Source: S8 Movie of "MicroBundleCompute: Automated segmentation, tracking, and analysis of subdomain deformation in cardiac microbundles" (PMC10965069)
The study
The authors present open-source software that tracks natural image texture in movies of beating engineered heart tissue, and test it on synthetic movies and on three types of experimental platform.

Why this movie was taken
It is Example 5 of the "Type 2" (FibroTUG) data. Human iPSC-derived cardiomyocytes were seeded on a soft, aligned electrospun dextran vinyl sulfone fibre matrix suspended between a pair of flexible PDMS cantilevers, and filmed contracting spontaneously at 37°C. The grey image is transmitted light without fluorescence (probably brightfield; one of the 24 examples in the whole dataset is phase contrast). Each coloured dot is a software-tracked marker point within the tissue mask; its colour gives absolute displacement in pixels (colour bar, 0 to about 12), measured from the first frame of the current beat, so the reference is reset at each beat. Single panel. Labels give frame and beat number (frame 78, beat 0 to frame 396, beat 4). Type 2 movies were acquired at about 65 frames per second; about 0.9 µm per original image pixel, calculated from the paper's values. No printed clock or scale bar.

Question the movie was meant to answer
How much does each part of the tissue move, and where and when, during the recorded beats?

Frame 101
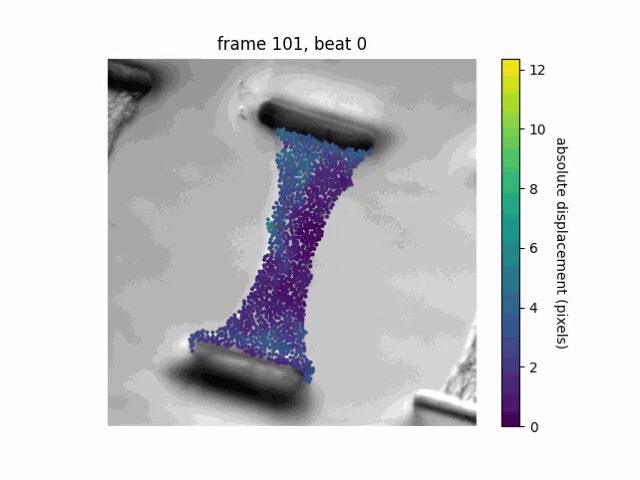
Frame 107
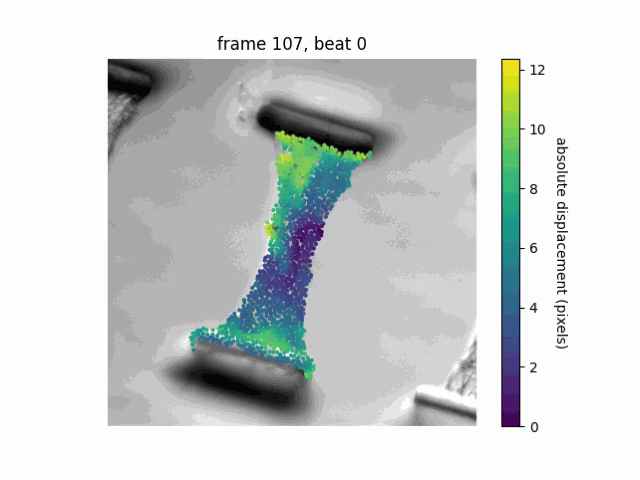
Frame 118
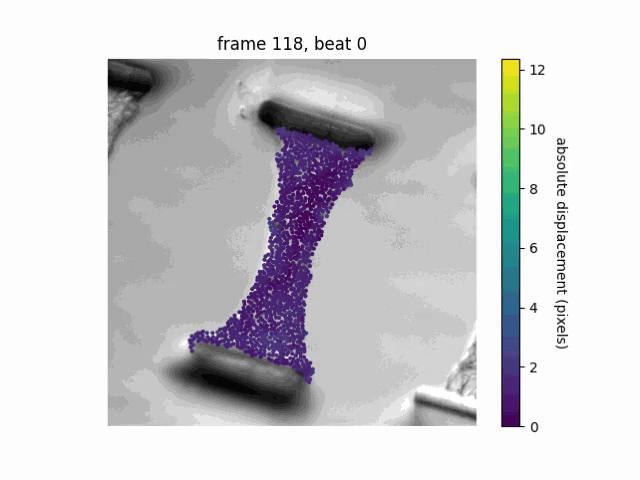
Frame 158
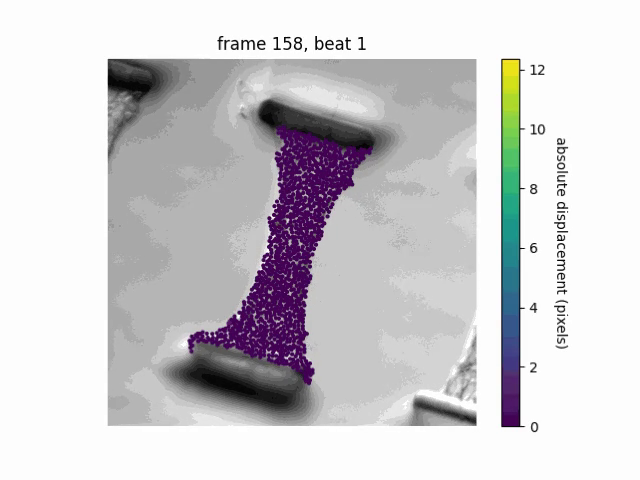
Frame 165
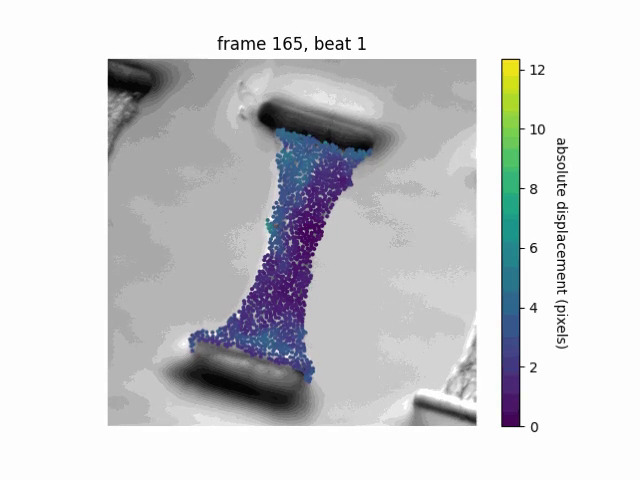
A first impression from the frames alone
Three physically separate-looking bundles keep one rhythm. Seen, as recorded in the notes: both neighbouring posts bend within about two frames of this bundle at each onset, and the three share the small variation between intervals. Established: independent spontaneous iPSC-cardiomyocyte tissues usually have their own rates. Inference: cells or fibres may bridge them outside the field, posts or substrate may transmit mechanical pulls that entrain pacemaking, or an unreported external stimulus may drive all three. Mechanical entrainment would be the most novel. The near-simultaneous starts leave little time for a slow mechanical trigger within each beat, but not for gradual phase locking.

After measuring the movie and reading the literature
Three separate heart-tissue strips beat in step
In one five-second recording, three tiny strips of lab-grown human heart muscle with clear space between them contracted in step on five of five beats, whereas in the one other recording that could be tested the strips did not share one rhythm; what ties the three together was not tested.

The tests that would settle the cause cannot be run here: no stimulator record, wide field, long recording or cut is available, and the only independent recording does not repeat the effect. What follows is an observation in one recording, with an inferred explanation.

Seen: one whole heart-muscle strip and the corners of two neighbours contract in step, 3 of 3 strips on 5 of 5 beats. The bottom-right strip follows the top-left by 1.3-1.8 frames (about 20-27 ms) at every threshold, scatter 0.08-0.15 frame. Intervals average 63.8 frames, about 0.98 s, and agree to about 0.1 frame between posts. Each neighbour pulls toward its own tissue and relaxes at its own time, so this is neither stage motion nor passive dragging. The central posts start first, about 11 and 33 ms ahead, but this depends on which part is tracked, so I do not claim a travelling wave.

Contrast: in Example 3, also soft and aligned, three strips are in view. The centre beats every 53.0-53.7 frames, the outer two about every 50.3-52.2. Top-centre lag falls from 15.8 to 7.8 frames and bottom-centre from 28.7 to 22.4. Two of three pairs therefore drift. The third, top-bottom, changes little after the first beat (12.8, then 14.3-15.1) and might be near-locked or simply similar in rate. So locking of all bundles is not general in this platform, but independence of every pair is not shown. Cross-talk is small, not zero: at most 0.07 px in one direction, 0.09-0.12 px in the other, against beats of about 4 and 2.6 px.

Untested: the cause. Conduction through an unseen cellular bridge fits the tight lags best (about 52%), but no bridge is seen, even in clean images, and fabrication is meant to prevent one. A stimulator is a serious rival (about 28%): the rate is near 1 Hz and regular, though both papers say spontaneous. Mechanical entrainment, the novel reading, is about 10% with every variant, given PDMS on glass. Coincidence is about 6%.

The source paper plots only the central bundle (Figs 1, 5, 6; S2, S3). The nearest opened paper synchronises separate human cardiac spheroids through a movable plate (PMC8313529). What is left as new is one unremarked instance with no visible coupler, a caution that neighbouring bundles may not always be independent samples.

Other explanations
1. Unreported common stimulus, about 28%. For: period about 0.98 s at 65 Hz, near 1 Hz; CV about 0.5%; tight lags. Against: "spontaneous" in this paper and the parent paper; no pacing protocol in passages searched; Example 3 has bundles at different rates; Fig S3_2 shows different periods across examples, roughly 39-60 frames. Pacing of Example 5 alone is not excluded.
2. Mechanical entrainment, about 10%. For: deformation entrains cells about 100 µm apart on gel (reviewed in PMC5797104); spheroids synchronise through a movable plate (PMC8313529). In Example 3 the top post shifts 0.09-0.12 px at the centre's contraction (about 4% of its 2.6 px beat), so some cross-talk, or an optical halo, exists. Against: posts are PDMS on a glass coverslip; my rough estimate is nm motion about 200 µm away; central posts shift at most about 0.07 px, usually 0.02 or less, at the bottom bundle's contraction; Example 3's centre is not locked to either neighbour.
3. Coincidence, about 6%. Chance of both phases within 2.6 frames is about 0.7% even with equal rates. Yet Example 3's top and bottom bundles have near-equal rates by themselves (about 51.3 and 51.8 frames), so rate matches do occur.
4. Stage or tracking artefact or passive pull, about 1%: opposite motions, distinct twitch shapes.
About 3% other.

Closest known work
Nearest: PMC8313529 (opened). Pairs of separate hiPSC-cardiac spheroids synchronise through a movable plate. Same: human cardiac tissues without contact in step. Differs: an imposed mechanical coupler and compression, with irregular periods.
PMC5797104 (opened): theory, reviews cells about 100 µm apart on gel synchronising and about 15 min mechanical pacing. Differs: single cells, soft gel.
PMC3123623 (opened): cardiomyocytes coupled by visible bridging fibroblasts.
PMC11653763 (opened): parent FibroTUG platform; frequency and irregularity per tissue; no inter-tissue synchrony in passages read.
PMC8178324 and PMC517946: openings only.
Left as new: one unremarked instance in a FibroTUG array, with no visible coupler and unknown cause.

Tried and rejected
- Whole-frame drift or shake: rejected (opposite motions, quiet blank areas).
- Passive pull by the central bundle: rejected (amplitude, direction, relaxation).
- One stimulator setting for all Type 2 movies: rejected by Example 3 and Fig S3_2. Pacing of Example 5 alone remains open.
- Visible bridge: looked for, none seen in field or focus.
- Claim that all three Example 3 bundles are independent: narrowed. Top-bottom lag is 12.8, 14.3, 15.1, 14.5, 14.6 (SD 0.85), nearly constant after beat 1, although their interval variations anticorrelate (-0.3 to -0.7).
- Claim of a wave from the central bundle: withdrawn as shown; landmark-dependent.
- S8 central top post trace: unreliable, dots and double peak.

